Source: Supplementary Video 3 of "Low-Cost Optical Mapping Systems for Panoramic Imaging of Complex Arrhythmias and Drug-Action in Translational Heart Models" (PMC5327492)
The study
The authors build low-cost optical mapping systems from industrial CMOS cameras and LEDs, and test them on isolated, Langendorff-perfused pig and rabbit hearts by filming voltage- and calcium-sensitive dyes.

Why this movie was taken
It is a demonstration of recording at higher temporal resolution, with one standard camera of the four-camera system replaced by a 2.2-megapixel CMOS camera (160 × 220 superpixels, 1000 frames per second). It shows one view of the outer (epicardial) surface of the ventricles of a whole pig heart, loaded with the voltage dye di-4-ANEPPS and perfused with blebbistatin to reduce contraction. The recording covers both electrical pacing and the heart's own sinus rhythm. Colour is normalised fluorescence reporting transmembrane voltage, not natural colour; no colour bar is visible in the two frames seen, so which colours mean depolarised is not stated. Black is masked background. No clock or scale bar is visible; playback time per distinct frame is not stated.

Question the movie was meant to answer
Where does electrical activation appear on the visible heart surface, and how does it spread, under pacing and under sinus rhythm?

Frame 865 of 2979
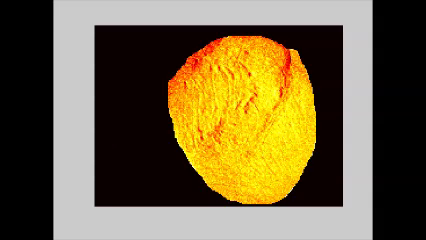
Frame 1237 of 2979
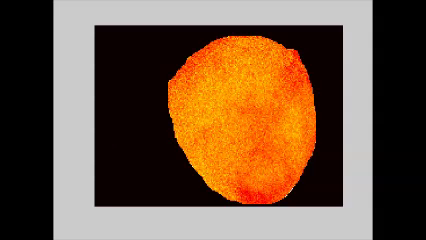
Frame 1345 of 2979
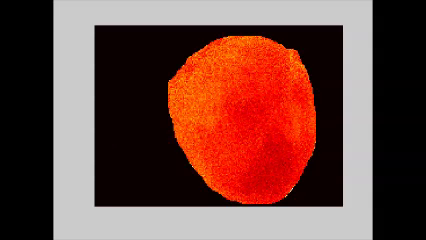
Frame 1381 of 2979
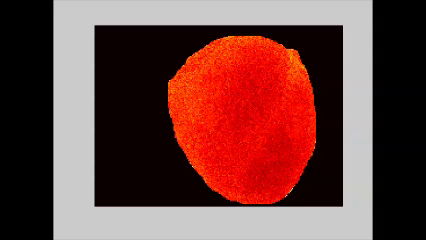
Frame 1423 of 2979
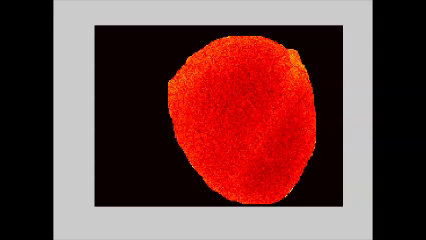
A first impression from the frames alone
Fine surface texture may appear in two episodes per beat, with a smoother interval between them. Seen: faint flecks and ridges are visible early on the plateau at 596, the surface looks smoother at 681, and strong ridges develop by 766-865. The second beat looks similar: streaks are visible in the left island at 1951-1969, mild texture remains at 2041, the surface is smoother at 2126, and strong ridges are present at 2296-2381. The notes describe only the late episode. Established: motion of a textured surface under fixed pixels adds a false signal. Inference: the tissue may move early, return close to its reference position, then move further during the main contraction. Early movement could come from deep muscle or regions excited first, or from an atrial pull; alternatively, fixed spots with weak voltage signal may simply show whenever the tissue depolarises.

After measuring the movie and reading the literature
Heart surface shifts one way, then the other
In 2 of 2 beats of one pig heart, false texture on the right ventricle appears early and again more strongly later, with a partly reversed light-dark pattern, which suggests (displacement itself could not be measured) that the incompletely stilled surface sat to one side of its reference position and then moved to the other.

Tissue displacement could not be measured, since the raw fluorescence is not available. What follows is what the texture shows, then what is inferred.

The heart was treated with blebbistatin to reduce contraction, yet the right ventricle in 2 of 2 beats carries an early false texture, a smoother interval and a stronger late texture: 16.2, 8.6, 31.4 and 18.3, 8.4, 23.8 (x0.001) after removing a fixed voltage-following pattern. The reader's refutation, a single rise without a dip, does not hold. The smooth interval is not clean, only comparable with rest, and beat 1 has a further weak rise at 1161.

The two episodes partly oppose each other. Projected on the other beat's late map, the surface reads about -0.4 early, near zero at the dip and +1.2 or +0.7 late, in 6 of 6 blocks in both beats. Voltage hardly changes between early and dip, so spots with weak voltage signal cannot be the whole cause. They are a real part: 16-23% of early and 57-58% of dip variance. The reversal is partial; the late map explains only 22-34% of early variance.

The inference is motion on both sides of a reference position. About half of the early coefficient was already present in resting muscle. In beat 2 the drift predates atrial firing; in beat 1 the slope turns near atrial firing, so an atrial share remains possible. The extra early change resembles the pre-beat pattern only weakly (0.25 and 0.07), so it is not simply more of the same movement.

What drives the extra change is undecided. In the sinus beat, muscle that has not yet fired already shifts, by up to -0.19. In the paced beat it does not. One beat supports pull from earlier-excited muscle and one opposes it.

Another pig heart, Video 4 Voltage 1, shows an early hump, shallow dip and opposed late peak in 3 of 3 beats (-0.57 to -0.59); the calcium view of the same tissue is weaker and the anterior voltage view weak. Videos 1, 2 and 5 give no clean test; the rabbit movie shows none.

The paper's trace for this recording shows no texture. Fig. 2e shows streaks in fibrillation without discussion in the passages read. The nearest paper, PMC6224482, describes such patterns as motion artefact, and early stretch before shortening is known by strain imaging. What remains new is one example with a within-beat sign reversal. Optical flow on raw video would settle it.

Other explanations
(1) Fixed weak-voltage spots alone: cannot dip and reverse at steady plateau voltage; below 5% as whole cause, certain as a component (57-58% of dip variance). (2) Atrial pull as main cause: 10%. For: atrial edge fires at about 320 and 1745 and in beat 1 the late-pattern slope turns from +0.10 to -0.09 per 100 ms. Against: in beat 2 drift was faster before atrial firing (-0.18) than after (-0.08), and in beat 1 the pattern is present at 150-210. 1 of 2 beats for, 1 of 2 against. (3) Pull by regions excited first: 40%, see above. (4) Local early active contraction or shape change in another direction: 35%; in the paced beat deepening follows the local upstroke, which fits this, but in sinus it precedes it. A voltage-tied pattern not captured by G could also imitate some deepening. (5) Codec, colour scale or noise: below 3%; pattern carries over between beats and fails in shifted nulls.

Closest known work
Nearest: PMC6224482 (opened by passages): motion gives a characteristic tile-like dark-bright pattern in pixel-normalised optical maps, present even at 0.4 pixel of motion. Same mechanism; different in that the passages read do not follow the sign of the pattern within a beat. PMC10952556 (passages): review, upstroke little affected by motion. PMC10250274 (passages): early systolic positive strain peak before shortening in failing human left ventricles; same biphasic sequence, different chamber and method. PMC3559624 (opened): human RV wall velocity has an isovolumic contraction phase before systole. PMC9579492 (passages): marker-tracked deformation with di-4-ANEPPS in beating pig hearts, asking about ischaemic ectopy. Left as new: only this example, with the within-beat sign reversal and its sinus/paced difference.

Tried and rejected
Withdrawn: the earlier claim that the plateau is least motion-contaminated at the dip. A check gives 7.7 at 1031 against 8.6 at 676, so it is not the cleanest interval. Replaced: upper-RV region comparison by fixed still-resting pixels. Plain contrast cannot separate gain from motion, so signed, cross-beat templates were used. The LV early positive swing (+0.45 at 490, +0.31 at 1990) goes the opposite way to the RV and was not pursued, because LV gain and motion templates are correlated (-0.44). The pre-beat pattern correlates only weakly with the early change (0.25 and 0.07), against a simple continuation of one movement. Absolute displacement not recoverable. Rabbit run failed once for memory, redone.

